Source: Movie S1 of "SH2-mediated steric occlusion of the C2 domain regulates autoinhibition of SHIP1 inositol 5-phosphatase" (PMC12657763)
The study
SHIP1 is an immune-cell enzyme that removes the 5-phosphate from the membrane lipid PI(3,4,5)P3. The authors study how its domains control membrane binding and activity, using purified proteins on artificial bilayers and single-molecule imaging in living cells.

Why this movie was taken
It compares two versions of the SHIP1 central module (PH-PP-C2, lacking the N-terminal SH2 domain) in differentiated, neutrophil-like human PLB-985 cells at 37 °C. Left, labelled WT: unmutated module. Right, labelled CBL1 3D: three lysines in the CBL1 loop of the C2 domain changed to aspartates (K741D/K743D/K747D). Both are fused to mEos3.2; a brief 405 nm exposure converts a fraction from green to red so that single molecules can be followed by TIRF microscopy, which lights only the region near the coverslip. Display is greyscale. The white outlines are not explained; they probably mark the cell edges. Frames are 22 ms apart; printed clock 0 to 4378 ms. Scale bar 2 µm.

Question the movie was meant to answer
How do single molecules of the two versions bind to and leave the plasma membrane, and do they differ?

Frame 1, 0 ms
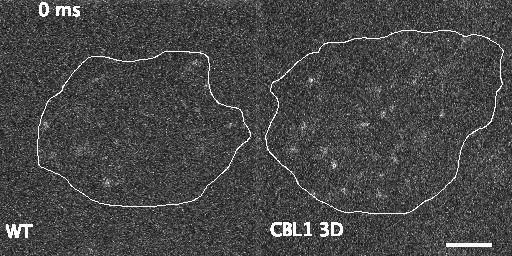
SHIP1 helps shut down PI3K signalling in immune cells: PI3K makes PI(3,4,5)P3 on the inner face of the plasma membrane, and SHIP1 converts it to PI(3,4)P2. Only the PH-PP-C2 module is present here, without the SH2 domain that in full-length SHIP1 can dock on phosphorylated receptors, so binding probably relies on the module's own lipid or protein contacts. Earlier work found those contacts very brief: about 38 ms in the same cell line, unchanged by a PI(3,4,5)P3 burst, and detectable on artificial bilayers only with phosphatidylserine plus PI(3,4,5)P3 (PMC10448276). In the relative SHIP2, basic residues of the phosphatase and C2 domains are thought to bind phosphatidylserine (PMC5550278). In CBL1 3D, three positive lysines become negative aspartates. If this loop touches anionic lipids, the mutant should bind less often or leave sooner; if not, the two should behave alike.

At this moment each cell has a few photoconverted modules at its coverslip-facing membrane, some compact, others hazy. A freely diffusing cytosolic protein would probably smear across about a micrometre in 22 ms, so the compact spots are probably molecules slowed by membrane binding and the hazy ones faster-moving. The CBL1 3D cell shows roughly a dozen clear spots, the WT cell only a handful, so the mutation does not abolish membrane association. Spot number also depends on expression, photoconversion and cell area, so it does not rank affinity.

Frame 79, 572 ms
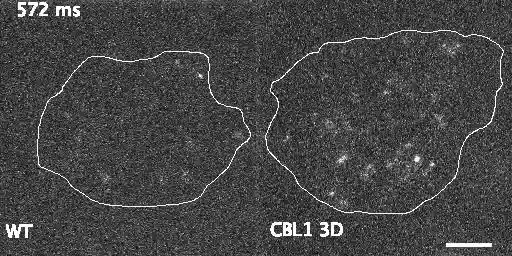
In both cells, SHIP1 modules turn over quickly at the membrane: most bright spots are lost from their place within one or two 22 ms frames, while others appear elsewhere. Some places light up again after a gap. Near the lower left edge of the WT cell, signal seen at 0 ms is gone by 66 ms before a sharp spot appears there at 88 and 110 ms; near the upper left edge of the CBL1 3D cell, a molecule holds from 0 to 22 ms, and another lights up about half a micrometre away at 88 ms. These are probably separate dockings. A few contacts last longer: a WT molecule near the lower right margin holds from 154 to 176 ms and dims at 198 ms, and mutant signal in the right half stays within about 0.2 µm from 110 to 154 ms.

Underneath is probably brief, weak docking from the cytosol. Lateral movement out of a spot, blinking or bleaching can also end one, but mEos-tagged Grp1 and LactC2 stayed visible for about 370–390 ms in the same cell line (PMC10448276), so bleaching should rarely be what ends such short contacts.

The CBL1 3D cell keeps showing more spots, including several bright ones at 572 ms, so the three lysines are not essential for this binding. Dwell times show no clear difference yet.

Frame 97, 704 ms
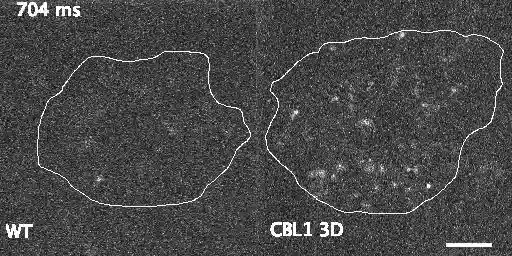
At consecutive 22 ms steps, some SHIP1 modules in both cells stay near one place for several frames before their signal is lost. The brightest CBL1 3D molecule at 572 ms barely moves through 616 ms and is gone from that place at 638 ms. Another bright one nearby at 638 and 660 ms lies over a micrometre away, so it is probably a different molecule. In the WT cell, signal at the pointed edge persists from 572 to 660 ms and sharpens before vanishing by 682 ms. It could be one molecule slowing down or several binding in turn.

Both versions therefore show contacts of tens of milliseconds, alongside single-frame or blurred visits. Longer-lived spots probably reflect extra lipid or protein contacts, though mEos3.2 blinking or bleaching could shorten any of them. The mutant again shows many more spots, while WT is almost empty at 682 ms. These few tracks reveal no clear dwell-time difference, which fits the three lysines being dispensable for brief docking.

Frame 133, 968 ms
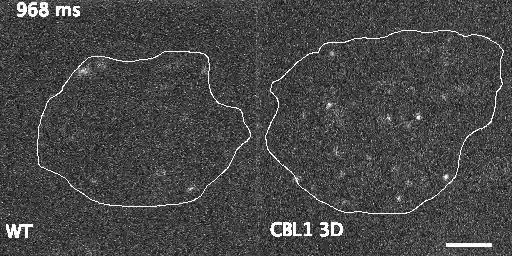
SHIP1 modules keep exchanging at both membranes, and most bright molecules are lost from their spot within 44 ms: two sharp WT molecules at 792 ms are gone by 836 ms. A few stay longer, in both versions. A WT module inside the cell lights up at 858 ms, hardly moves through 902 ms, and fades at 924 ms. A CBL1 3D module near the cell's right lower edge persists from 924 to 968 ms, shifting only about 0.1 µm. These two stays, of similar length, fit molecules held while bound.

Near the upper left edge of the CBL1 3D cell, signal recurs within about 0.3 µm throughout this interval. One unusually long-lived molecule, repeated docking at a favourable membrane patch, or stationary background could explain it.

Spot number swings strongly: at 858, 902 and 924 ms WT has at least as many bright spots as the mutant, whose signal is then mostly blurred, before several sharp mutant molecules appear at 968 ms. Chance arrivals and a small photoconverted pool could produce such swings. A lone bright spot outside the WT outline at 836 ms warns that not every single-frame flash is necessarily a membrane-bound module. No clear dwell-time difference has emerged.

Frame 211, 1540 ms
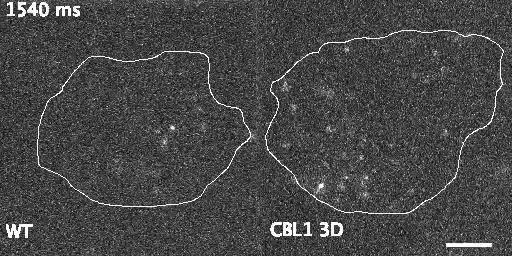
SHIP1 modules keep arriving and leaving at both membranes, and each version holds some molecules for several frames. In the WT cell, a sharp molecule in the upper left stays within about 0.1 µm from 1078 to 1144 ms and is gone by 1166 ms. In the right half of the CBL1 3D cell, signal stays within about 0.3 µm from 1056 to 1144 ms. The mutant also has a creeping contact: near its lower left edge, signal is present in every view from 1408 to 1540 ms and moves about half a micrometre, which fits one bound molecule diffusing slowly along the membrane for at least 130 ms.

The WT upper edge behaves more like a revisited place. Signal is there in every view from 1122 to 1254 ms but jumps about 0.5 µm between 1210 and 1232 ms, is lost at 1276 and 1298 ms, and lights up nearby again at 1320 and 1342 ms. Successive dockings explain this better than one stay.

WT is nearly empty at 1056 and 1452 ms while the mutant stays populated, so the charge reversal still leaves docking possible. The mutant's recurring upper-left signal is absent at 1056 ms, which argues against fixed background there. No dwell-time difference is evident.

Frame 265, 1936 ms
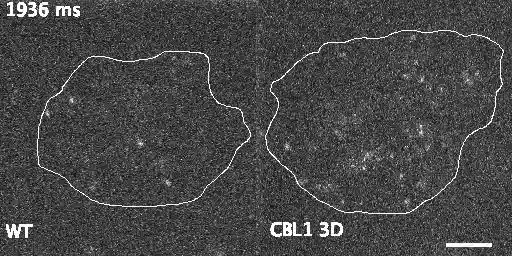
SHIP1 modules keep exchanging at both membranes, and in the WT cell they dwell at or return to one place for over 300 ms. Near the lower part of the WT cell, signal is present in almost every view from 1606 to 1936 ms, creeping about 0.7 µm in small steps and fading only briefly, as at 1804 ms. One slow molecule that blinked, or several docking in turn, would both fit. A shorter, sharper WT contact near the upper margin holds within about 0.1 µm from 1694 to 1760 ms. The mutant's creeping lower-left signal dims from 1562 ms and is gone by 1628 ms, ending its stay of about 150 ms or more.

The CBL1 3D cell has several sharp spots at 1606 ms, but much of its signal at 1672, 1738 and 1936 ms is broad, while WT spots are mostly compact. Faster movement of weakly held mutant molecules could cause this, as could overlap of several molecules. A sharp flash outside both cells at 1870 ms repeats the warning about isolated flashes. Dwell times still show no clear difference.

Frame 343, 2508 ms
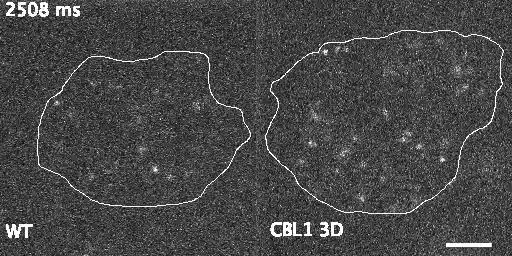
SHIP1 modules of both versions mostly make brief visits, but a WT molecule now makes a long, nearly motionless contact. Near the upper left of the WT cell, two sharp molecules about 0.4 µm apart are visible at 2134 ms; one of them is present in every view from 2112 to 2266 ms, stays within about 0.2 µm, and is gone at 2288 ms, a stay of at least 154 ms. A slow protein partner or nonspecific trapping could hold it so still. In the CBL1 3D cell, signal near the left edge recurs from 1936 to 2222 ms in steps of about 0.2–0.5 µm, which fits slow diffusion of one bound molecule or successive dockings.

At the WT left edge, weaker signal switches on at 2266 ms, where nothing was visible at 2222 and 2244 ms, and then recurs within about 0.2 µm through 2508 ms. That onset argues against fixed background. Near the earlier lower WT candidate, faint signal returns in most views, probably by repeated docking; since this place was mostly dark early in the movie, background is unlikely there too.

The mutant is mostly blurred at 2310 ms but shows many more distinct spots at 2508 ms, so sharpness fluctuates from view to view. Dwell times still show no clear difference.

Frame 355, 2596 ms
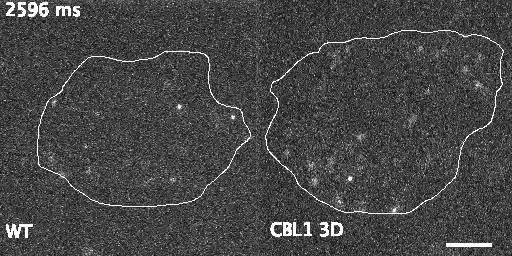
SHIP1 modules of both versions keep exchanging at the membrane, but consecutive 22 ms views now catch several staying put. The longest run is in the WT cell: the weak signal at its left edge is present at every step and drifts only about 0.1–0.2 µm. This extends its possible stay to about 330 ms, since 2266 ms. One slowly moving bound molecule or repeated docking at a favourable patch would both fit.

A CBL1 3D molecule appears at the lower edge at 2552 ms and has hardly moved by 2596 ms. Another holds its place inside the cell from 2574 to 2596 ms and brightens, perhaps because it bound partway through the first exposure. WT has similar pairs of frames at its lower-left corner and near its pointed right edge. In contrast, the bright lower WT molecule at 2508 ms is gone by 2530 ms.

Mutant modules can therefore still be held nearly still for tens of milliseconds, but these few tracks cannot rank dwell times.

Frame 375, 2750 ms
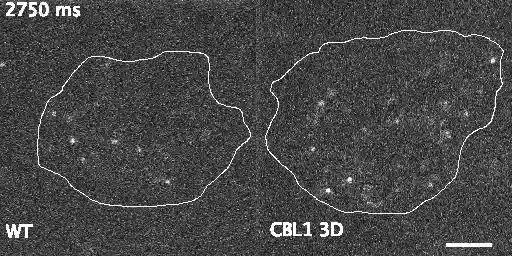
A CBL1 3D module is now held almost motionless at the membrane, the stillest single stay so far. The molecule that lit up near the lower part of the mutant cell at 2574 ms keeps its place, brightness and compact shape in every view through 2750 ms, so it has lasted at least 176 ms with drift of roughly 0.05 µm. A protein held only by fluid lipids would probably wander several tenths of a micrometre in that time, so this one may be tethered to a slow protein complex or trapped nonspecifically. One such molecule does not show normal affinity; in earlier work 1–2% of these modules likewise outlasted the rest, possibly in membrane folds or assemblies (PMC10448276).

By contrast, the WT signal at the left edge persists but creeps about 0.5 µm along it, extending its possible stay to about 480 ms. The movement fits slow diffusion, though successive dockings are at least as likely over so long. The two sharpest WT molecules at 2596 ms fade within 22 ms, and most mutant spots are equally brief, so no systematic dwell-time difference is evident.

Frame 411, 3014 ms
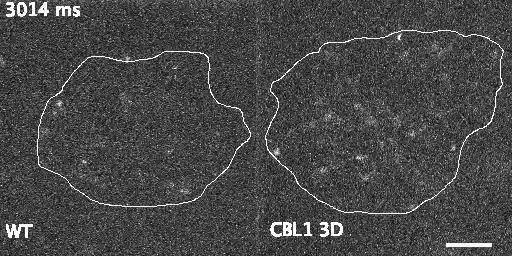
SHIP1 modules of both versions are still mostly making brief contacts, but each cell keeps a few for around 100 ms or more. The two sharp CBL1 3D molecules near the lower edge end separately: the inner one is lost at 2794 ms, while the other drifts only about 0.1 µm through 2838 ms and is lost at 2860 ms. The long near-motionless mutant stay, about 200 ms in all, is therefore over, most likely through release, though a single blink or bleaching step would look the same. Another mutant molecule then holds its place at the upper edge from 2926 to 3014 ms.

In the WT cell, signal at the left edge stays within about 0.2 µm through 2970 ms. Because it appeared abruptly and has since crept, it is more likely a favoured docking place than fixed background. Near the lower part, WT signal recurs within about 0.6 µm throughout and is split or elongated from 2838 ms. This suggests neighbouring molecules docking at a favourable patch, though one diffusing molecule could contribute. Much mutant signal is blurred, but the persistent contacts still reveal no clear dwell-time difference.

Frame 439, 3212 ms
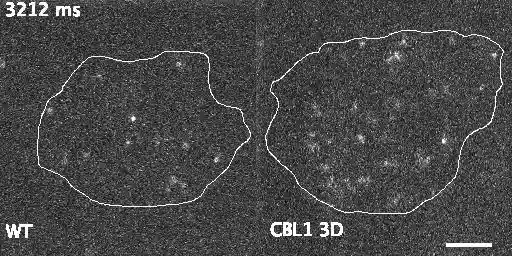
SHIP1 modules in both cells are still mostly making brief dockings, but the longest runs in this interval are in WT. Two neighbouring WT molecules near the lower edge, roughly 0.6–0.8 µm apart, are both present from 3058 to 3168 ms, each shifting only about 0.3 µm or less between views. This strengthens the earlier reading of separate molecules sharing a favourable patch. Weaker WT signal near the upper right edge recurs within about 0.25 µm in every view from 3014 to 3212 ms, continuing a run that began about 2904 ms, which fits repeated docking or one slow molecule.

In the CBL1 3D cell, a molecule in the lower half shifts about 0.25 µm from 3036 to 3080 ms, then stays put until 3102 ms. One at the upper margin and one at the upper right corner each recur within about 0.3 µm from 3146 to 3212 ms. The upper-edge molecule held until 3014 ms dims sharply at 3036 ms.

The WT left-edge signal has now recurred for more than 900 ms, making one uninterrupted stay unlikely; repeated docking at a favoured place fits better. Crowded, blurred mutant spots are harder to link, so shorter mutant runs do not yet show faster release.

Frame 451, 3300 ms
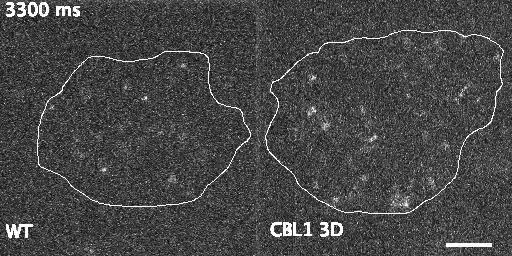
Brief docking still dominates, but SHIP1 modules in both cells also show how differently single contacts can behave. In the CBL1 3D cell, a molecule in the lower left holds within about 0.1 µm from 3234 to 3278 ms and is lost by 3300 ms. Mutant signal at the upper right corner also stays near its place, as it has since 3146 ms, dimming by 3300 ms. Another mutant molecule nearby is compact at 3256 and 3278 ms, then a streak about 0.7 µm long appears beside it at 3300 ms, perhaps the same molecule freed from a slow partner. A longer mutant streak at 3278 ms spans about 1 µm, far for lipid-like diffusion in 22 ms, so it may be a weakly held or near-membrane molecule, or several overlapping.

In the WT cell, the upper-right signal has now recurred for about 400 ms and the lower patch stays occupied, whereas the sharp molecule at 3212 ms is gone within one frame. The streaks could mean looser mutant contacts but do not establish a dwell-time difference.

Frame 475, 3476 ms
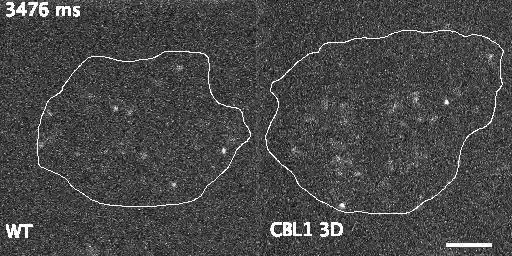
A CBL1 3D SHIP1 module makes another long, nearly motionless contact, so reversing the three charges does not prevent stable holding. In the right half of the mutant cell, a sharp molecule shifts about 0.1 µm between 3322 and 3366 ms, then barely moves through 3476 ms, a stay of at least 154 ms. It first appears about 0.7 µm from the streak at 3300 ms, so it may be that mobile molecule caught by a slow partner, or a new arrival. This, the second such stay after the one from 2574 ms, argues against generally looser mutant contacts, though nonspecific trapping is possible. Mutant signal at the upper right corner has now recurred since 3146 ms, for about 330 ms.

In the WT cell, the upper-right signal has recurred for about 570 ms and the lower patch stays occupied. Both outlast the roughly 370–390 ms for which well-retained mEos-tagged markers stayed visible in this cell line (PMC10448276), which favours repeated docking. Much mutant signal is still broad, especially at 3410 ms, and most contacts in both cells are brief, so no dwell-time difference is clear.

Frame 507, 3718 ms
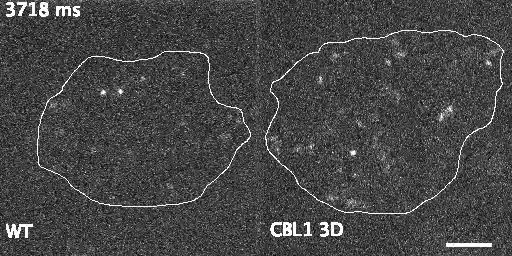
Brief docking continues in both cells, and the WT module now shows mobile-looking contacts too. At 3586 ms, WT signal near the upper right edge smears over about 0.8 µm, and signal at the lower patch stretches over about 0.5 µm. At 3564 ms each place held two neighbouring spots, so two overlapping molecules or one diffusing along the membrane would fit. The WT upper-right signal then drops out at 3630 ms, ending a run of about 700 ms. The CBL1 3D cell has a similar streak at 3718 ms, so streaks alone do not show looser mutant binding.

The mutant's motionless molecule lasts through 3498 ms and is gone at 3520 ms, about 180–200 ms in all, through release, blinking or bleaching. WT has its own nearly still contact: the right-edge molecule first seen at 3454 ms stays within about 0.15 µm through 3542 ms and is gone at 3564 ms, some 90–110 ms. Other mutant signal in the lower half recurs within about 0.2 µm from 3564 to 3674 ms. Upper-right-corner signal in the mutant has now recurred for about 570 ms; it splits in two at 3630 ms, favouring repeated docking over one long stay.

Two sharp WT molecules appear only at 3718 ms. No dwell-time difference is clear.

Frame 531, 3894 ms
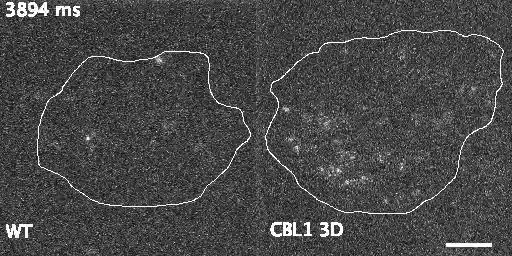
SHIP1 modules of both versions keep docking briefly, and in this interval each holds a few for tens of milliseconds up to about 100 ms. Of the two WT molecules at 3718 ms, one dims by 3740 ms while the other stays in place through 3762 ms. Another near the left edge holds from 3806 to 3850 ms, and one at the upper margin recurs from 3784 to 3894 ms with about 0.3 µm of movement in most steps. A further WT molecule inside the cell hardly moves from 3850 to 3894 ms.

In the CBL1 3D cell, signal near the lower margin stays within about 0.3 µm from 3718 to 3806 ms, a stay of at least 88 ms. A sharp molecule near the left edge holds only from 3740 to 3762 ms, and the brightest molecule at 3718 ms dims at 3740 ms and is gone by 3762 ms. By 3894 ms, broad, overlapping signal dominates the lower left half, probably from mobile molecules, several neighbours or both.

The mutant's upper-right-corner signal recurs until 3850 ms, then is no longer clear, which argues against fixed background. With comparable stays on both sides, this interval gives no sign of faster release by the mutant.

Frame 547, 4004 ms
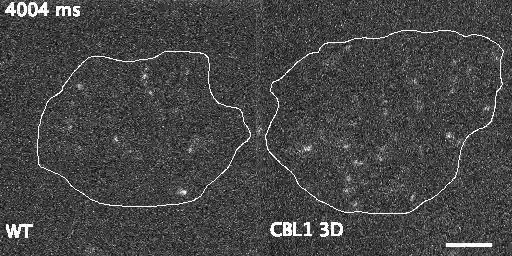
SHIP1 modules of both versions are again released or lost within a frame or two in most places, and the few longer contacts are similar in length. In the CBL1 3D cell, a molecule at the left edge holds within about 0.1 µm from 3894 to 3938 ms, and another near the lower margin stays put from 3938 to 3960 ms. Signal at the right edge then recurs within about 0.2 µm from 3960 to 4004 ms. Two sharp mutant molecules at 3916 ms last one frame, as does a sharp WT one near the pointed edge at 3960 ms.

The WT molecule that held inside the cell until 3894 ms is gone by 3916 ms. WT signal at the upper margin, present since 3784 ms, stays sharp through 3916 ms, then splits and shifts about 0.6 µm, favouring several molecules docking nearby over one long stay.

The mutant's crowded lower-left signal disperses into scattered spots by 4004 ms, so that crowding was transient, probably chance arrivals.

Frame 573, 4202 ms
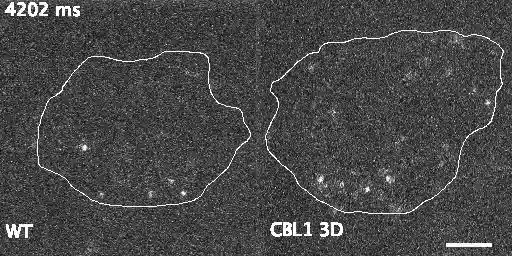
SHIP1 modules of both versions now show matching long contacts, one in each cell. In the WT cell, a molecule near the lower right margin stays compact and within about 0.2 µm in every view from 4004 to 4202 ms, a possible stay of at least 198 ms and one of the steadiest in the movie. A neighbouring spot seen until 4092 ms makes a hand-over between molecules possible. The CBL1 3D signal at the right edge recurs within about 0.4 µm over the same time and has now been present since 3960 ms. It sharpens as it goes, which fits a molecule settling or fresh docking.

Another WT molecule near the left edge drifts about 0.4 µm from 4026 to 4158 ms, which fits slow diffusion while bound. Most mutant molecules are briefer: one inside the cell brightens in place from 4136 to 4158 ms and is gone by 4202 ms, when new ones light up near the lower margin. The paired long stays again suggest that the three lysines are not needed for holding, but do not rank dwell times.

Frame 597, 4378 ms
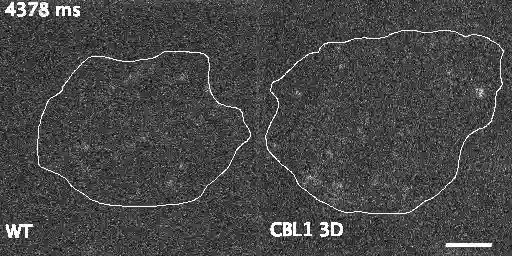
SHIP1 modules of both versions end the movie as they began, with mostly brief contacts and a few favoured places. At the CBL1 3D cell's right edge, recurring since 3960 ms, two molecules roughly 0.4–0.7 µm apart are now visible side by side. The inner one stays within about 0.2 µm from 4202 to 4312 ms, the outer one drifts toward it, and a single bright spot remains between their positions at 4378 ms. Neighbours sharing a slow or lipid-rich patch probably explain this long recurrence better than one stay.

WT behaves similarly: one molecule near the lower edge holds within about 0.2–0.3 µm from 4224 to 4312 ms, and another appears beside it by 4290 ms. The steady WT molecule near the lower right margin is gone by 4246 ms, as are the mutant's brightest lower-margin molecules.

WT is nearly empty at 4378 ms, a fluctuation seen before. Across the movie, the charge reversal neither abolishes docking nor produces a clear dwell-time difference. That fits these lysines being dispensable here, but one cell each cannot exclude a modest effect.

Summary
SHIP1 limits PI3K signalling by converting PI(3,4,5)P3 to PI(3,4)P2, so it must reach the plasma membrane from the cytosol. Here the PH-PP-C2 module, without the SH2 domain, does so through sparse, mostly brief contacts. In both cells most spots are lost from their place within one or two 22 ms frames, which fits the 38 ms dwell time reported for this WT module in the same cell line (PMC10448276). Well-retained mEos markers stayed visible about ten times longer there, so bleaching should rarely end these contacts; release, and diffusion away, are the likelier causes.

A few percent at most stay longer. CBL1 3D molecules hold nearly still from 2574 to 2772 ms and from 3322 to 3498 ms; WT molecules do so from 2112 to 2266 ms and, with slight drift, from 4004 to 4224 ms. Other contacts creep a few tenths of a micrometre, as expected for diffusion while bound. Some places are revisited, especially in WT: the lower patch, upper right margin and left edge. The number of spots fluctuates but shows no marked decline over 4.4 s, so the photoconverted pool is not visibly depleted.

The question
The movie answers this partly. Both versions make short, repeated contacts, with rare stays of about 150–220 ms, and reversing the three CBL1 charges does not abolish docking. The mutant has about twice as many spots per membrane area, so its larger cell does not explain the difference; more photoconverted protein could. Over the whole cells, WT spots persist better: about 63% still have signal within 0.35 µm one frame later, against 47% for the mutant, after allowing for chance neighbours. Most of that gap comes from the revisited places. With the busiest membrane left out, the figures are 44% and 40% after 22 ms, and 17% in both after 44 ms. The sharpest molecules also persist alike. So there is no clear difference in how long a typical single contact lasts, though mutant spots are more often blurred (about 35% of isolated bright spots, against 19% in WT), which leaves room for faster movement or looser holding. One cell each cannot exclude a modest effect; that needs pooled tracks from many cells matched for expression.

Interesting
1. Docking is uneven. Less than a fifth of the WT membrane carries over half of its bright spots, and some places stay active for 700 ms or more, longer than one molecule would probably remain visible. In the mutant cell such places are less dominant but present (upper right corner, mostly 3146–3850 ms; right edge, 3960–4378 ms). Protein partners, membrane folds or local lipids could favour docking there. Confidence is high for recurrence, low for cause. Test: map repeat landings against chance, with a membrane dye and a phosphatidylserine sensor; PI(3,4,5)P3 is a weaker candidate, since a chemoattractant-driven rise did not change this module's binding (PMC10448276).

2. A few molecules of either version barely move for over 150 ms. Earlier work saw 1–2% outliers and suggested membrane invaginations or assemblies (PMC10448276); nonspecific trapping is also possible. Confidence is high that they are nearly immobile, low for cause. Test: measure diffusion for many tracks and compare with mEos3.2 alone.

3. The mutant cell holds more spots per area, and more of them are blurred. Losing the positive charges might leave arrival intact or even favour it while loosening the hold, but a larger photoconverted pool passing near the membrane is at least as likely. Confidence in a biological cause is low. Test: count landings per area, normalised to unconverted mEos3.2, across many cells.

